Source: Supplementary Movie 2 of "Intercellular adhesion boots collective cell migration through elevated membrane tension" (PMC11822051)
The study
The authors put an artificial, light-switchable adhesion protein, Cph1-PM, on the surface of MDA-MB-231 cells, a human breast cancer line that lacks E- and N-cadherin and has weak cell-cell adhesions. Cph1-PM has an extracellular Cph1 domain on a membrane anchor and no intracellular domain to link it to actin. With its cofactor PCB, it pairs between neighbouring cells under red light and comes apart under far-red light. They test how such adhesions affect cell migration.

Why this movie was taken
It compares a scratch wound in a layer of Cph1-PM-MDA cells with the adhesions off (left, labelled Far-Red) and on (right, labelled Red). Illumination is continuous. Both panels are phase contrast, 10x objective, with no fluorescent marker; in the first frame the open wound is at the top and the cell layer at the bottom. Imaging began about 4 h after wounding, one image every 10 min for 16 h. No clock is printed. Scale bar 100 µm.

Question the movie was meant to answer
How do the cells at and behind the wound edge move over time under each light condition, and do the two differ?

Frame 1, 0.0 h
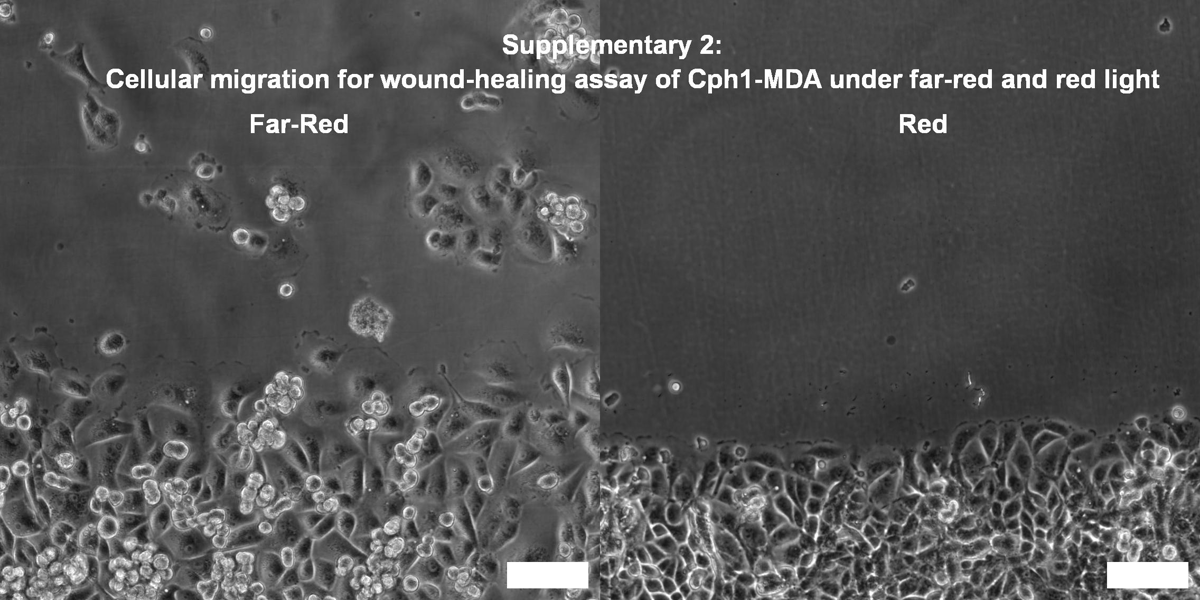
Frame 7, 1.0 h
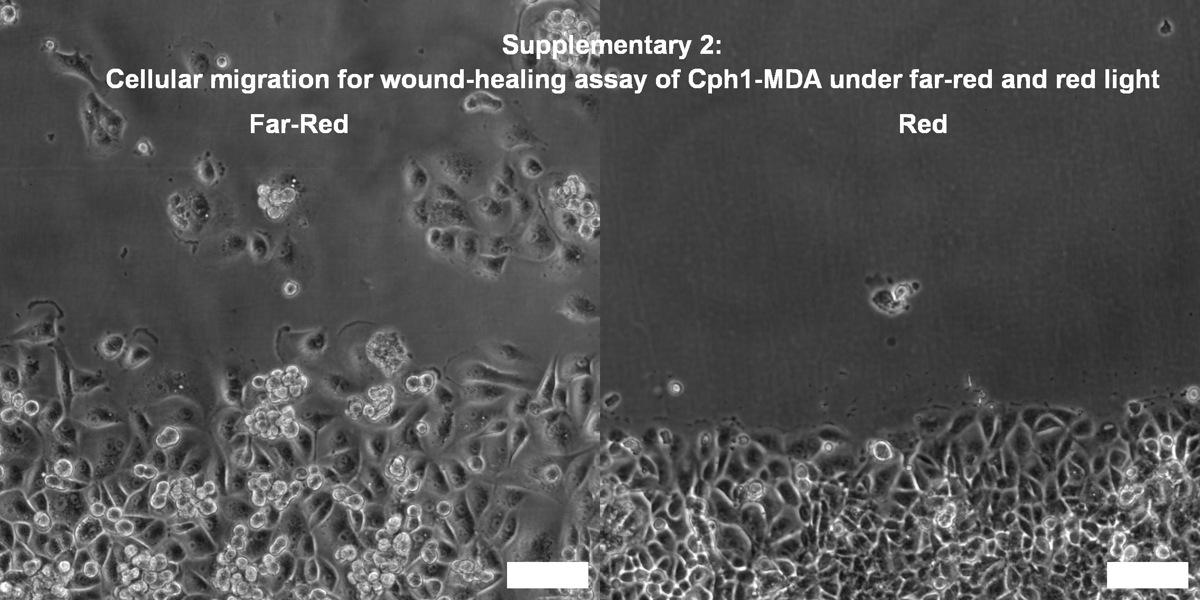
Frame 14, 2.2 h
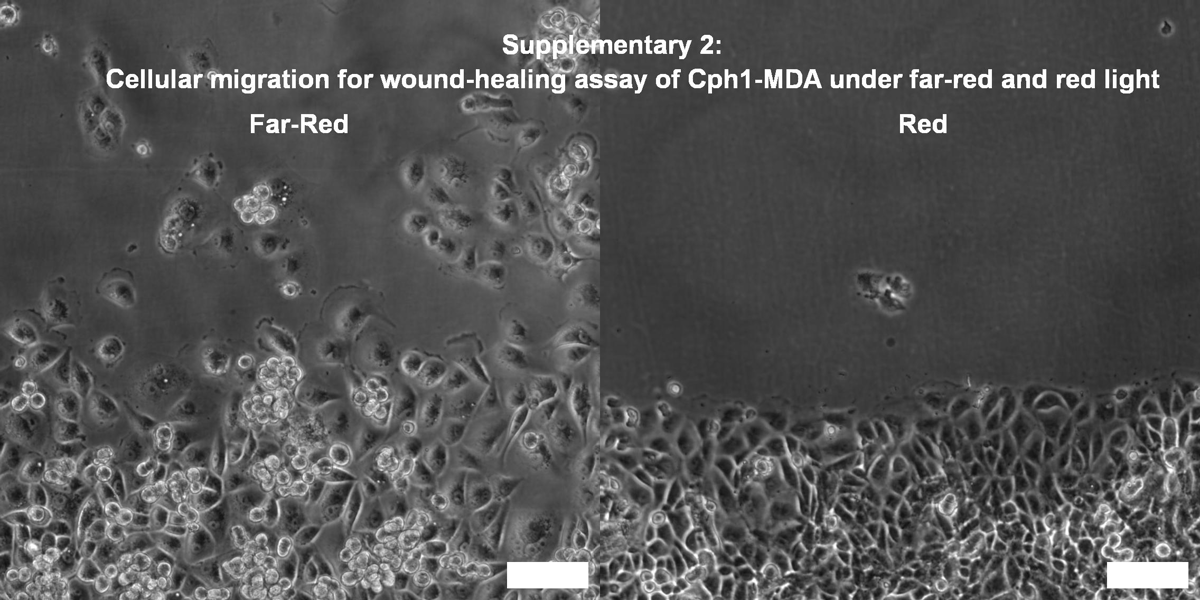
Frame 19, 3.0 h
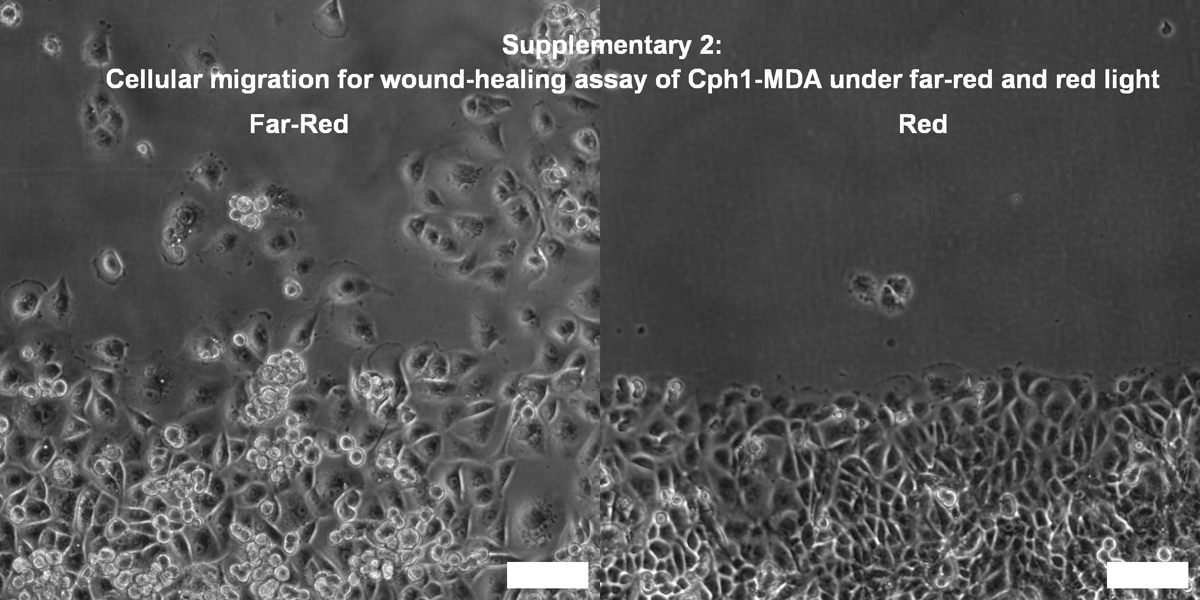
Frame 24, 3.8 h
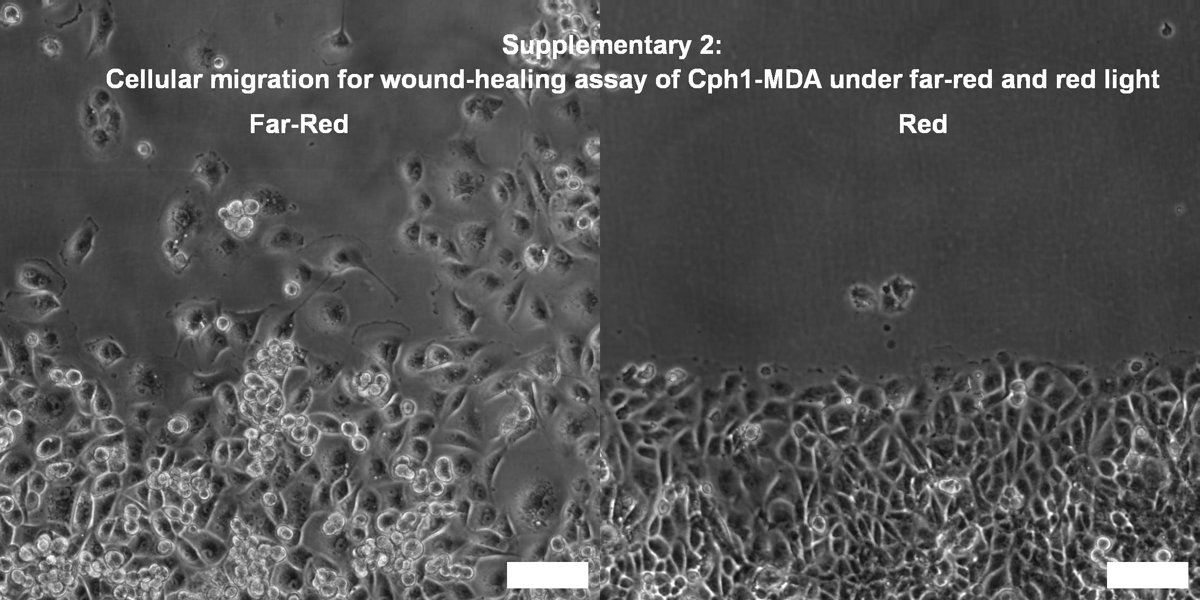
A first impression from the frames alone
Adhesion with no actin link carries a smooth front about 300 µm without fingers or lasting leader cells. Seen: the red margin stays nearly straight and unbroken for 16 h. Individual broad lamellae lead only briefly, and none grows into a multi-row finger. Known: free edges of cadherin-bearing epithelia often form fingers led by large leader cells, with contractile actin cables along their sides, and this depends on force passing from cadherin to actin. Inference: an outside-only bond may hold neighbours together while leaving out the cable and leader feedback that makes fingers. That would separate cohesion from leader selection. The field is only about 7 scale bars wide, so fingers spaced farther apart could be missed.

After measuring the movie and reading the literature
Smooth red-light front, but no actin-link explanation
Cells held together by a light-activated adhesion advance behind one nearly straight edge in this film, as the paper says, but the edge is not reliably that straight in the other films, and nothing here shows that a missing link to the cell's internal skeleton is the reason.

The decisive test of the first reader's idea, Cph1 with and without an actin link at equal density, does not exist in these films. The idea is therefore untested here, and the indirect evidence is mostly against it.

What is seen: in one red field the sheet advanced 296 µm in 16 h behind a nearly straight margin. Roughness was 11-20 µm (median 12.5) without growth, and a broad bump appeared in 2 of 31 sampled frames. One sudden bump came when the sheet swallowed two stray cells. The same code detects outgrowths in MCF-7: 140 µm peak to trough, broad bumps in 9 of 17 frames. Image registration moved the field by about 15 µm, which cannot straighten a margin.

It does not generalise well. Low roughness recurs in 2 of 4 other films with red light (Movies 4 and 6) and is absent in Movies 5 and 7. None of the four matches Movie 2's near-absence of broad bumps: 19 of 24 windows, 46 of 50, 4 of 9 and 9 of 15 were flagged in Movies 4, 5, 6 and 7. These bumps include notches and are not proven fingers. In Movie 4 two tailed single cells break out under red by frame 28 and stay ahead for hours, through the change to far-red.

Is it specific to adhesion? Evidence conflicts. Red is smoother than far-red in 2 of 3 side-by-side films, but equal with oleic acid. In the switch films, the first six hours are alike: 17.2 µm red in Movie 4, 18.1 µm far-red in Movie 5. Both then roughen, whichever way the light is switched, so time is confounded with light. The far-red wound of Movie 2 holds stray cells from its first frame, which could itself reflect weak adhesion during the 4 h before imaging.

The mechanism fares worse. The paper reports stress fibres along the cell edge and raised phospho-myosin at the wound edge under red, with one image showing arcs on front cells. That is not a proven multicellular cable, but edge contractility is not absent. Opto-E-cadherin, which does recruit catenins and link to F-actin, gives a 'stable and coordinated front' in the same line. I read its text but did not measure its movies.

The paper already reports a 'unified front' and shows it in Fig. 1. Supp. Fig. 2 shows more tightly aimed front cells in 3 red replicates. I found no roughness measurement, so one number for one field is all that is new. Ordinary cohesion at a clean, compact edge is the best reading, at about 0.65, and it too is inferred. Field-to-field chance remains a real rival.

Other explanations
(1) The missing actin link removes cable and leader feedback. FOR: MCF-7 grows outgrowths, but it is another cell line. AGAINST: actin-linked opto-E-cadherin gives a stable front in the same line (text only). The paper reports stress fibres along the cell edge and raised pMyosin at the wound edge under red; Supp. Fig. 5e shows arcs on front cells and a flank of one protruding cell, one example, not a proven multicellular cable. The low-roughness result varies among films that all lack the link. About 0.06. (2) Chance, or one favourable field: 0 of 4 other red films match Movie 2 on bumps. About 0.2. (3) Narrow field: MDCK leaders are about 162 µm apart, so 741 µm would hold about four if the spacing transferred; weak, about 0.05. (4) Registration or segmentation artefact: under 0.05 for Movie 2. (5) Density: my counts saturate and cannot decide; unresolved, overlapping the best explanation.

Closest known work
PMC11822051 (source, opened): same front, called unified; no roughness or finger measure found. PMC10562482 (opened, two passages): opto-E-cadherin, actin-linked, same line and 16 h wound assay; stable front with adhesion on, fringed edge with it off. Same phenotype; differs in having the cadherin tail. Its movies were not measured. PMC6110746 (opened): MDCK leader spacing about 162 µm, set by force correlation length. PMC8694416 (opened): chimeric cadherin ectodomains with intact tail alter collective gap closure; no tail-loss test. PMC2656544, PMC8759084 (search abstracts only). Left as new: only a roughness number for one red field.

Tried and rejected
Tests needed but not possible here: actin-linked Cph1, equal-density far-red, margin F-actin/pMyosin in these fields, replicate red fields. Main far-red after about frame 10: sheet merges with stray cells; only 4 frames used. Parental MDA: same problem at once. Blob density counts: saturate, not used. Frames where the front touches the text mask: dropped. Upper fronts of Movies 4/5: under text. Removing thin single cells by morphological opening hardly changed w (Movie 4 red 17.2 to 15.0; Movie 5 red late 29.9 to 32.5), so my earlier idea that high values were mainly solitary tailed leaders is rejected. No significance test: frames of one field are not independent.

